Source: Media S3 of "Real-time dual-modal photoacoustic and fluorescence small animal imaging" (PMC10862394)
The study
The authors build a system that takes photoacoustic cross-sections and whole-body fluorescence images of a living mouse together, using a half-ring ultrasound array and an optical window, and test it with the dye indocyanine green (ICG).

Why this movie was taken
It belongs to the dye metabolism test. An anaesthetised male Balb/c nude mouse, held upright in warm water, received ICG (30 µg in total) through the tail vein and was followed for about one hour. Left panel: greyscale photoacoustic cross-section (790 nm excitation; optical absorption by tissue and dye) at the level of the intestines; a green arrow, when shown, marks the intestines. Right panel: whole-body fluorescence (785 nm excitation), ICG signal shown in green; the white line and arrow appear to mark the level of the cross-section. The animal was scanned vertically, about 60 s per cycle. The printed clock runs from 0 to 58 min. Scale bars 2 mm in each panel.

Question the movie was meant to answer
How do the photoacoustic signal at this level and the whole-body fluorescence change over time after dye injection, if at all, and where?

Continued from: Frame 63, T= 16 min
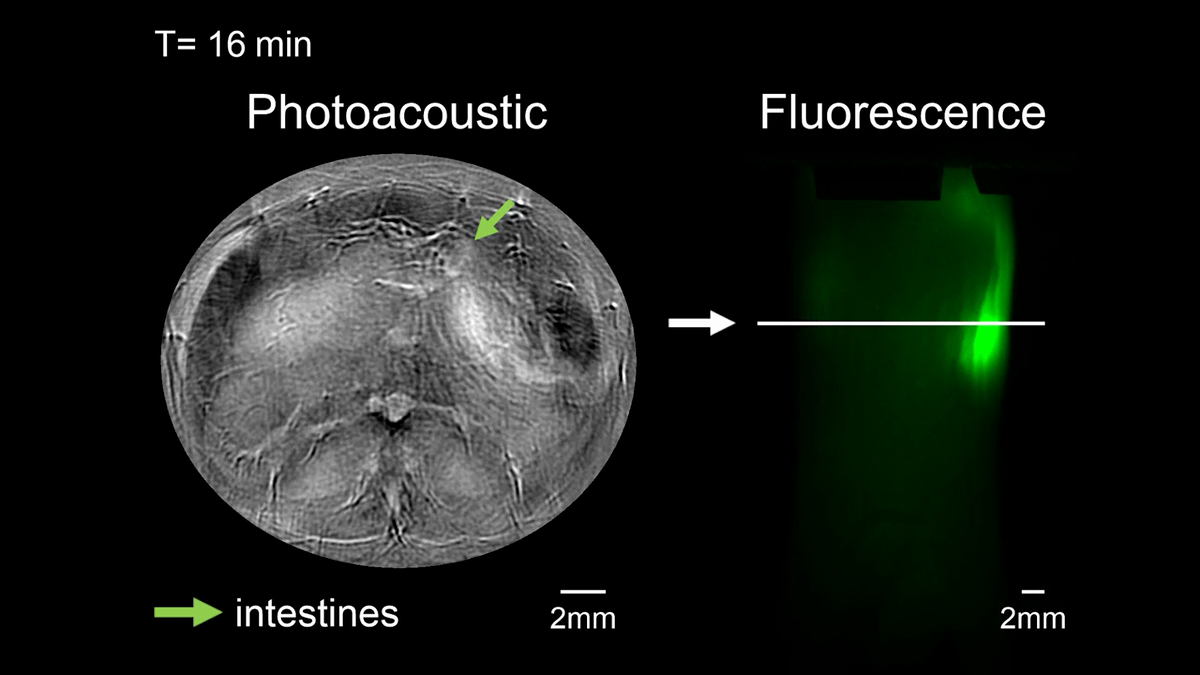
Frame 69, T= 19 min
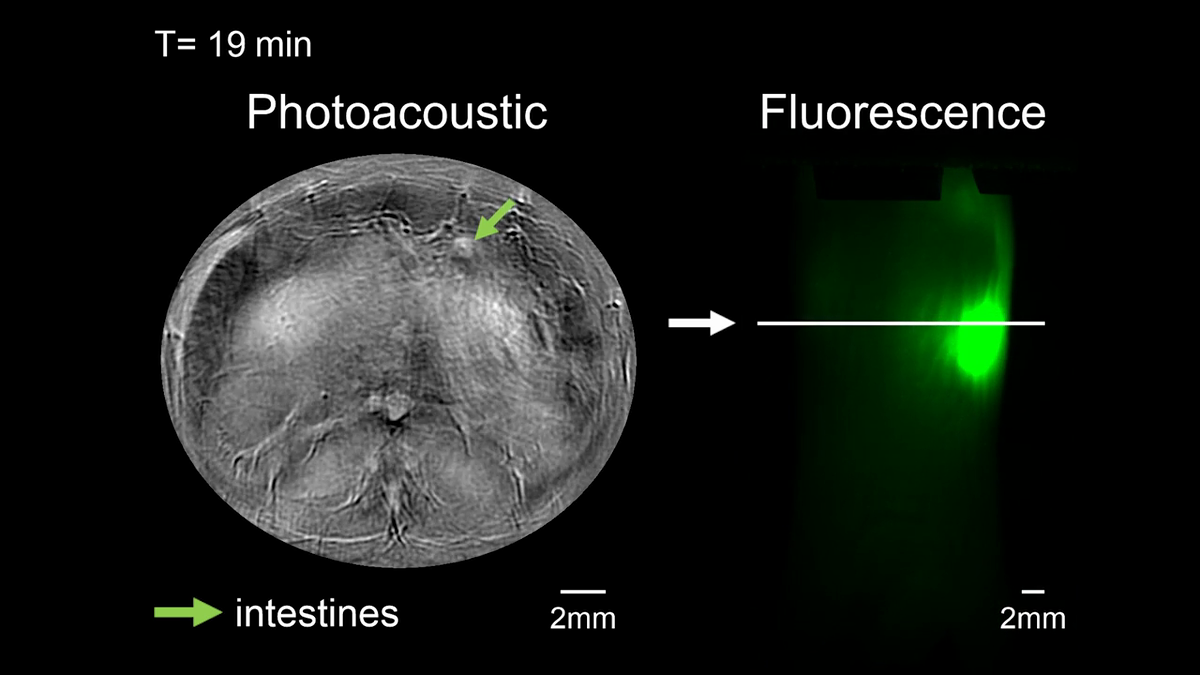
The mouse's bowel has taken on a much larger superficial load of ICG, most of it within about a minute. Between 16 and 17 min the narrow flank focus swells into a broad oval across and just tailward of the section level, its saturated area roughly tripling, then holds nearly the same shape to 19 min. The headward streak thins and dims by 19 min, which fits less dye remaining upstream as this loop fills. So fast a step suggests a bile pulse or a peristaltic push rather than steady hepatocyte secretion, though a loop pressing against the skin could add to it. The saturated core may hide further filling, and the surrounding halo is probably scattered light.

In the section, the curved band loses its shape by 18 min, yet the tissue there stays about a tenth more absorbing than before the flank focus appeared, while the back muscles do not. Luminal dye therefore remains possible, although a different loop in the slice could do the same. By 19 min a small, bright, rounded spot appears at the marked intestine. It is no brighter than structures that passed through this site earlier, so it needs to persist.

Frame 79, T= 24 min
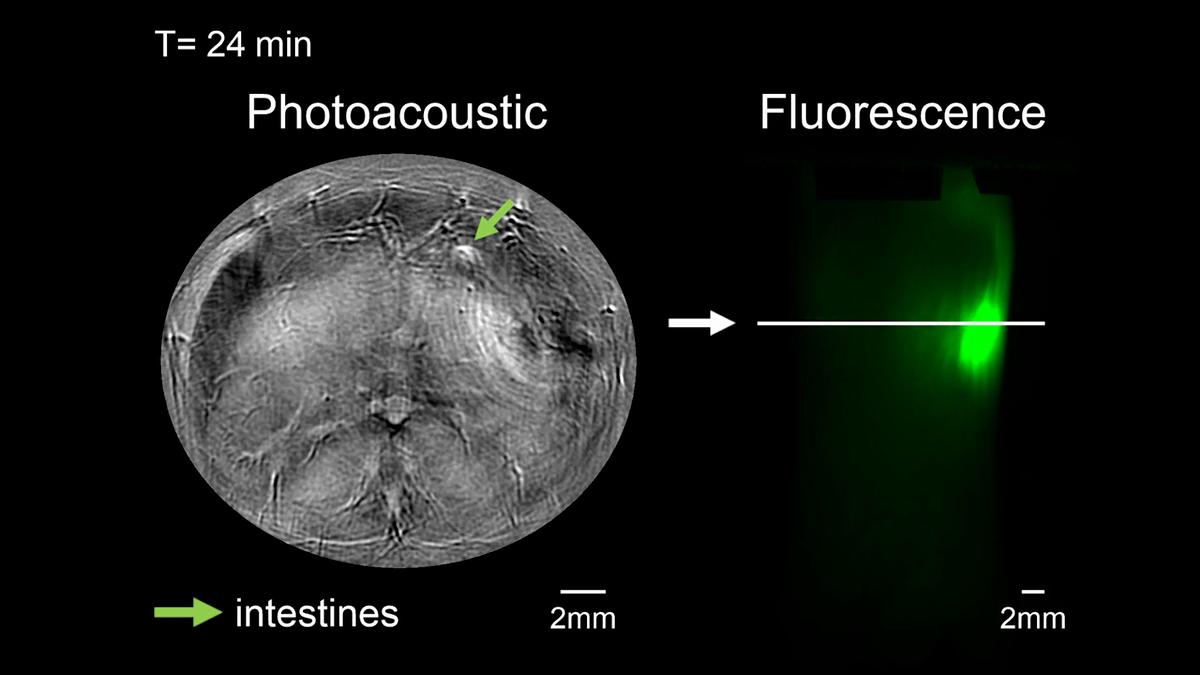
The mouse's bowel still holds concentrated ICG, but its superficial dye pool is now shrinking or being rearranged. The broad oval fluorescent load changes little to 22 min, then narrows by 24 min, losing most of its extent toward the midline while staying anchored at and just tailward of the section level. Peristalsis moving dye deeper or further along the loop would explain this, as would the loop turning away from the skin. The headward streak goes on fading, so it is not showing a fresh upstream load.

In the section, the small spot at the marked intestine passes the persistence test: it weakens slightly at 21 min, then by 23 to 24 min is brighter and sharper than anything seen at this site before, while the back muscles hold steady. This strengthens the case for luminal dye. Its rise as fluorescence falls suggests local redistribution, though the neighbouring flank band also changes shape, so motility or slice position may contribute.

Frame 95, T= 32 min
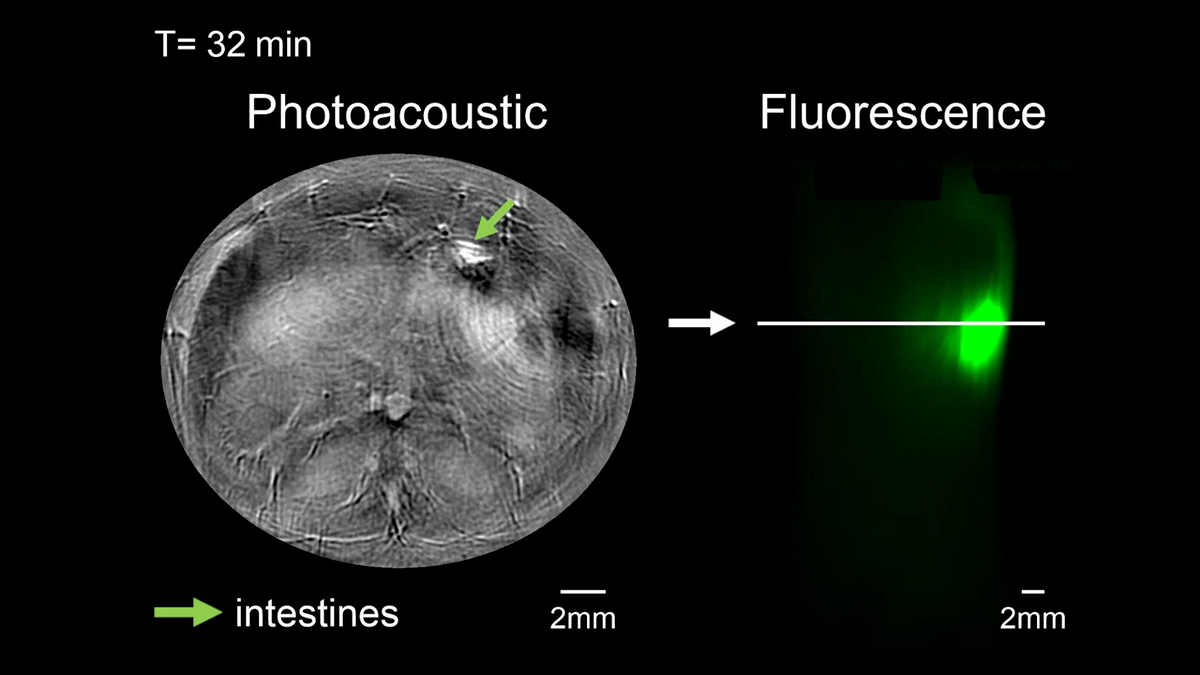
The mouse's bowel appears to empty and refill its superficial ICG pool, and the marked intestine now holds a convincing concentrated dye load. From 24 to 26 min the fluorescent focus shrinks to a narrow streak, then by 28 min it is a broad oval again and holds to 32 min. Blood is too depleted to supply this, so a peristaltic push or bile pulse into the loop fits best, though a loop turning away from the skin and back could mimic it. The headward streak is fainter by 32 min, suggesting that less dye remains upstream.

The marked intestinal spot dips slightly at 25 min and brightens by 26 min, when a dark area opens on its deep side. It reaches the top of the display range by about 28 min and enlarges to 32 min as the brightest absorber in the section, while the back muscles hold steady. This progressive local gain makes motility or slice position alone unlikely. The dark area could be unlabelled content, gas, or weaker detection behind a strong absorber. The spot's rise at 26 min, when fluorescence is lowest, may mean the two signals come from different loops, but both are high from 28 min, so their opposing trends at 24 min were temporary.

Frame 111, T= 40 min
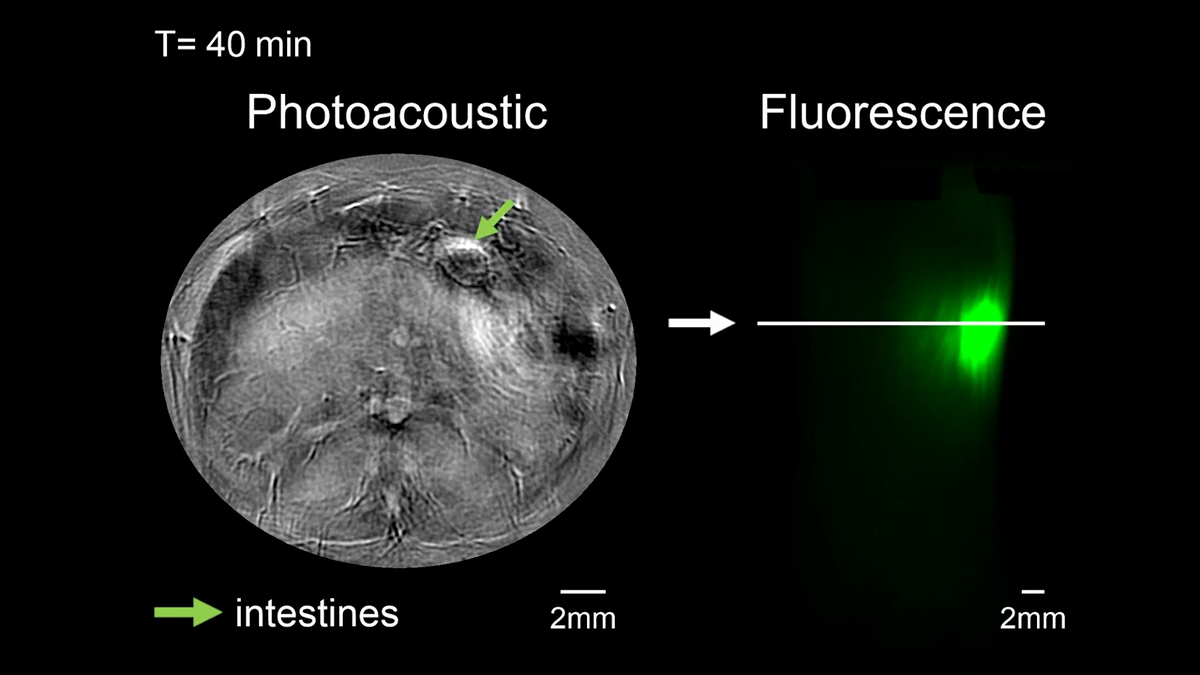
The mouse's marked bowel loop keeps a strong dye signal but changes shape, so its absorption now lies along one side of a wider loop. In the section, the compact absorbing spot stays strong to 34 min, then becomes a cap over an enlarging dark interior, and by 40 min a thin crescent along the belly-side edge of a rounded profile. The crescent remains at the top of the display range throughout, so thinning does not show a loss of dye. The back muscles and great vessels hold steady, so this change is local. A loop relaxing and filling with unlabelled content or gas, with dye against its wall, would fit, although the loop turning in the slice, or weaker detection of its deeper contents, could also leave only one bright edge.

Fluorescence narrows at 34 to 36 min, then recovers its broad oval by 37 to 38 min and keeps it at 40 min, a shorter repeat of the earlier emptying and refilling. The marked loop's bright edge shows no matching dip and recovery, so the glow probably includes other dye-filled bowel. Its position still shows no clear tailward transit.

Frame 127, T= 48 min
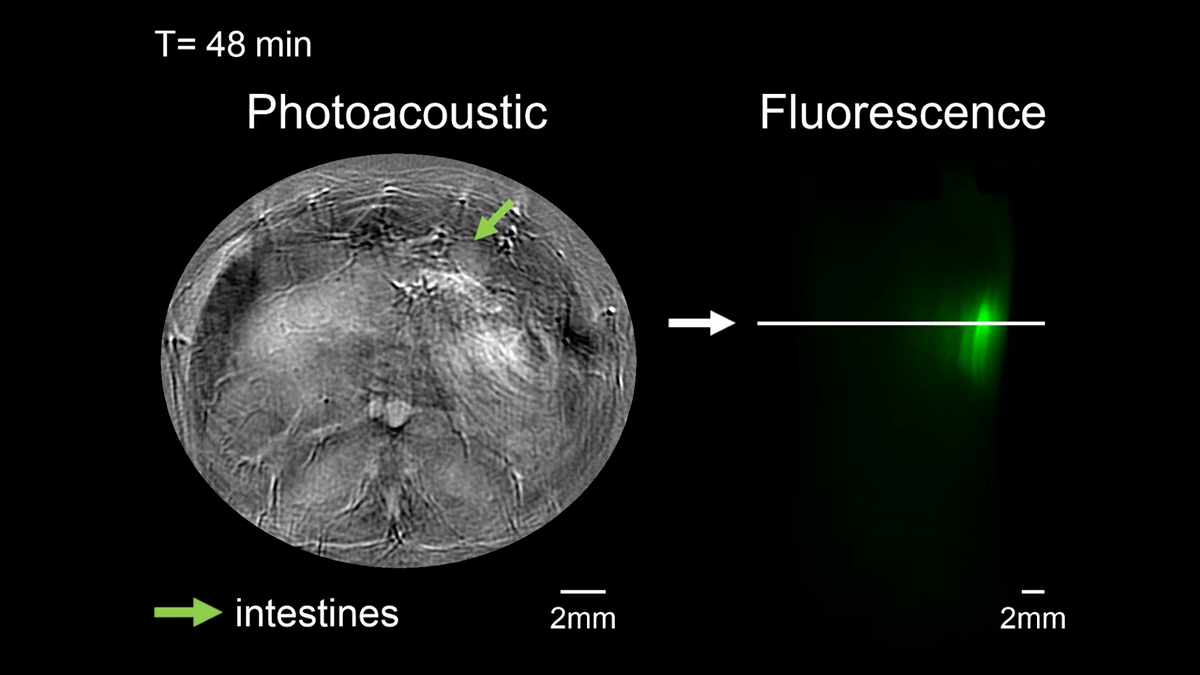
The mouse's bowel is rearranging its ICG: the marked loop loses its bright edge, and the flank loop that supplies most of the fluorescence then dims sharply. The marked loop keeps its rounded outline and bright belly-side edge to 42 min. It weakens at 43 min, by 44 min has become an oblique band, and by 48 min the marked site has no strong absorber, while an irregular bright band lies nearly 2 mm further from the belly wall and toward the midline. The back muscles hold steady, so a local contraction displacing contents inward fits. However, the vessels in front of the spine also sharpen, so a small change in posture or slice level may contribute, and the new band may be other bowel.

The fluorescent oval holds to 45 min, narrows slightly by 46 min, then collapses to a dim streak by 48 min. Its surrounding halo fades too, so much less light is escaping. Dye moving away from the imaged skin, or onward, would do this without leaving the body. The camera probably faces the back, so the marked loop's shift away from the belly wall need not explain the dimming; a separate flank loop may have emptied. Because earlier shrinkages reversed within minutes, this is not yet lasting clearance, and no tailward focus shows where the dye went.

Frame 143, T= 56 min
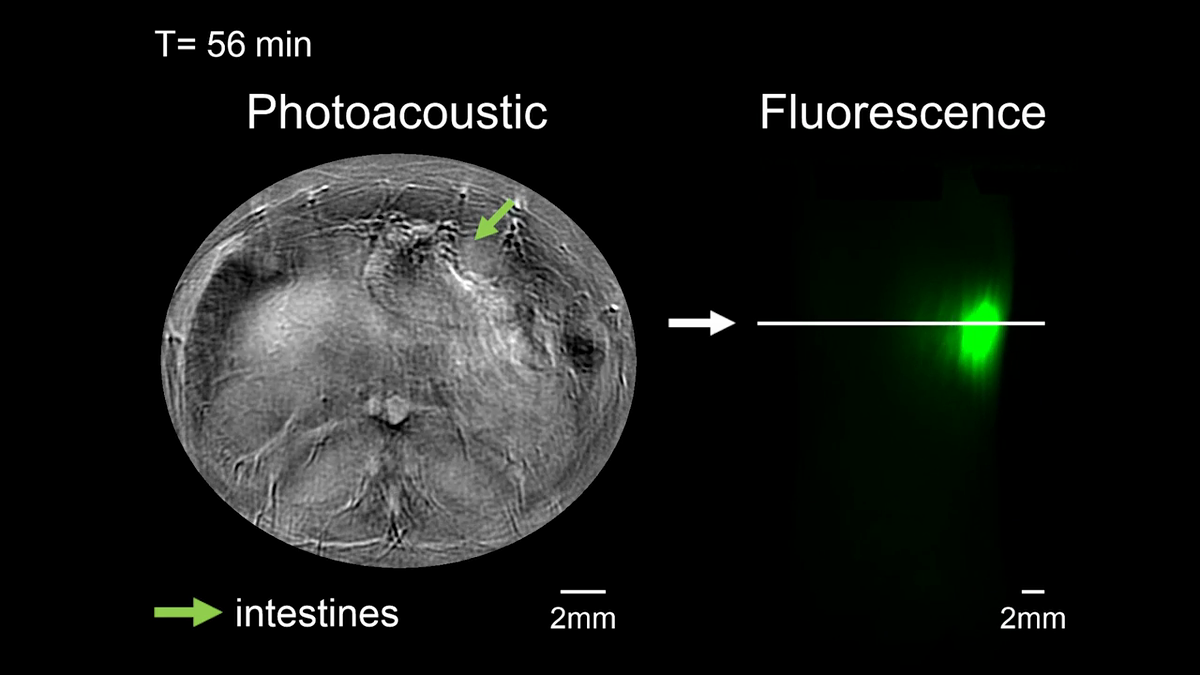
The mouse's bowel keeps ICG in play between loops, and the late loss at 48 min was not clearance. The deeper absorbing band persists to 49 min, then fades as a bright cap forms at the marked intestine by 50 min. This cap broadens along the belly-side edge of a dark, striped profile by 52 to 53 min, shrinks to a wedge by 54 min and is gone by 56 min, leaving an oblique bright line deeper. The back muscles and great vessels hold steady, so the loop probably filled and then contracted, although one loop replacing another in the slice would look similar. The dark interior could be unlabelled content or gas.

Fluorescence stays a narrow streak, only slightly stronger than at 48 min, while the cap is brightest, then regains its broad, bright oval by 55 to 56 min, after the cap disappears. This mismatch suggests that other dye-filled bowel near the flank supplies most of the glow. No tailward focus has appeared, so dye has probably shuttled locally rather than moved far down the gut.

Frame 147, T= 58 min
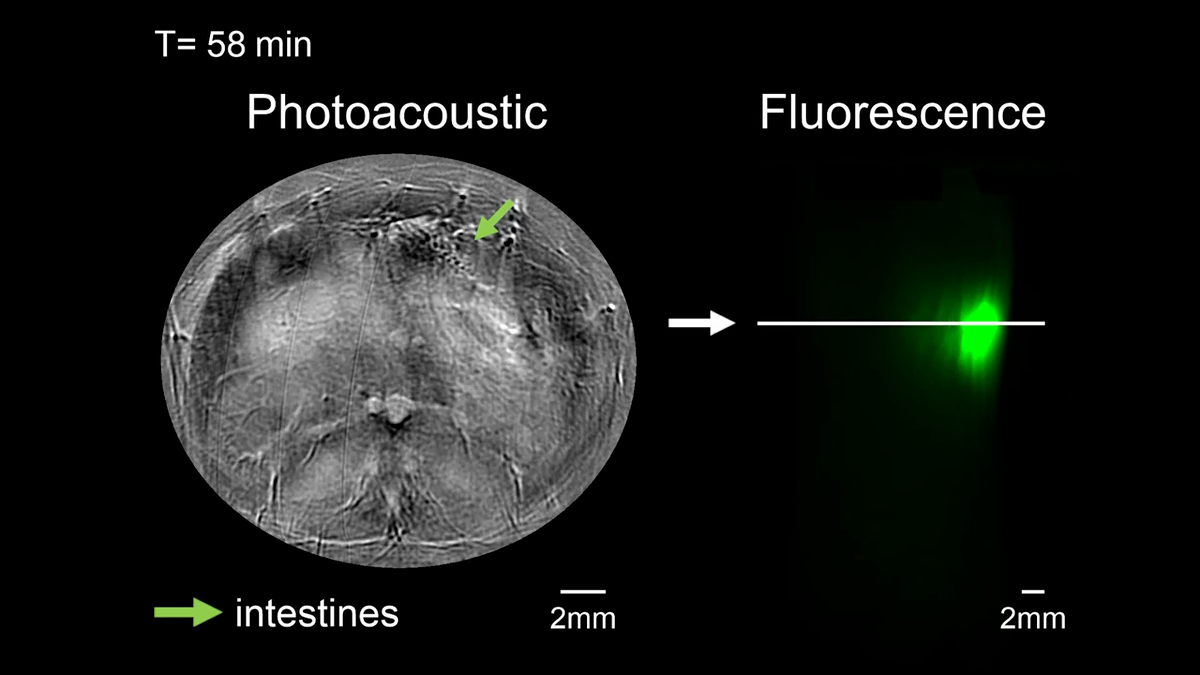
The mouse's bowel ends the hour still holding concentrated ICG near the flank, while the marked loop shows no renewed dye load. The fluorescent oval keeps nearly the same size and brightness from 56 to 58 min, still straddling the section level. The trunk around it stays almost dark, so blood remains largely cleared at this display setting. A saturated core could hide small gains or losses.

In the section, the oblique bright line deep to the marked intestine breaks up by 57 min. By 58 min short streaks lie deeper and toward the flank, and a rounded, probably bowel-like outline near the midline has gone. The back muscles and great vessels hold their places, so continuing motility is likely, though a slice shift could contribute, and the streaks need not be dye.

Steady fluorescence during this rearrangement supports the idea that other dye-filled bowel supplies most of the glow. Absence of a tailward focus does not exclude deeper transit, and dye elimination from the body is not shown.

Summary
The mouse clears ICG from blood. From other work, hepatocytes take up the protein-bound dye and export it unchanged into bile, without return from the gut (PMC8646094). Fluorescence is essentially absent at 0 to 1 min, then fills the trunk by 2 min as dye circulates and peaks at 3 min. Two flank patches headward of the section brighten most, but they are probably not the main liver: the companion liver-level scan, apparently of the same mouse, places a saturated liver about 14 mm headward of this section. One patch fades with the blood from 4 to 6 min, as a kidney or spleen would; the other, streaked along the flank, holds. A flank focus, probably bile-fed bowel, appears at 7 min, dominates this field by 8 min and enlarges abruptly at 16 to 17 min. It shrinks and refills around 24 to 28, 34 to 38 and 46 to 56 min. In the section, the marked intestine gains a small absorbing spot at 19 min, which exceeds anything earlier at that site by 23 min and strengthens to 32 min. It becomes a thin but still strong crescent by 40 min, weakens from 43 min and is lost by 48 min. A cap returns at 50 to 53 min, then disappears by 56 min. Flank fluorescence is still strong at 58 min, so elimination from the body is not shown.

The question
The movie answers the question clearly for the fluorescence pattern but only partly for photoacoustics. Fluorescence rises throughout the trunk (2 to 3 min), declines there, and concentrates in one flank at and just tailward of the section level (8, 11, 32 and 58 min). Photoacoustic signal shows no clear dye-related rise during the blood phase. At the marked intestine it rises locally from about 19 min, is strong from 28 to 42 min, then falls and briefly returns (50 to 53 min), while the back muscles hold nearly steady. A deeper flank region also stays about a tenth above its early level from 13 to 42 min, but moving bowel could cause this. Bowel motion and slice position prevent firm attribution of every change. Both displays saturate, organ and loop identities are inferred, and this is one animal without a dye-free control.

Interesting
First, the flank focus grows in steps, notably at 16 to 17 min, rather than smoothly. Bile may enter in pulses, through gallbladder or sphincter activity, or peristalsis may gather dye near the skin. The step is certain; its cause is not. Faster imaging, cholecystokinin or bile-duct cannulation could separate these.

Second, the marked loop and the flank glow do not rise and fall together. Both are strong at 32 and 40 min, but fluorescence collapses at 26 min while the spot brightens, is narrow at 50 to 53 min when the cap is bright, and is broad at 56 min when the cap is gone. They probably report different bowel loops, especially if, as seems likely, the camera faces the back while the marked loop lies near the belly wall. Depth and self-quenching could contribute. I am moderately confident. Multiwavelength volumetric photoacoustics, then imaging of excised bowel, would test this.

Third, no tailward focus appears within the hour. This need not mean stalled transit: in rats, ICG had reached only the duodenum and proximal small intestine 4 h after injection (PMC10771464). Anaesthesia may slow it further, and deeper transit could be hidden. Comparing ICG along excised gut from awake and anaesthetised mice, with or without a prokinetic drug, would help.

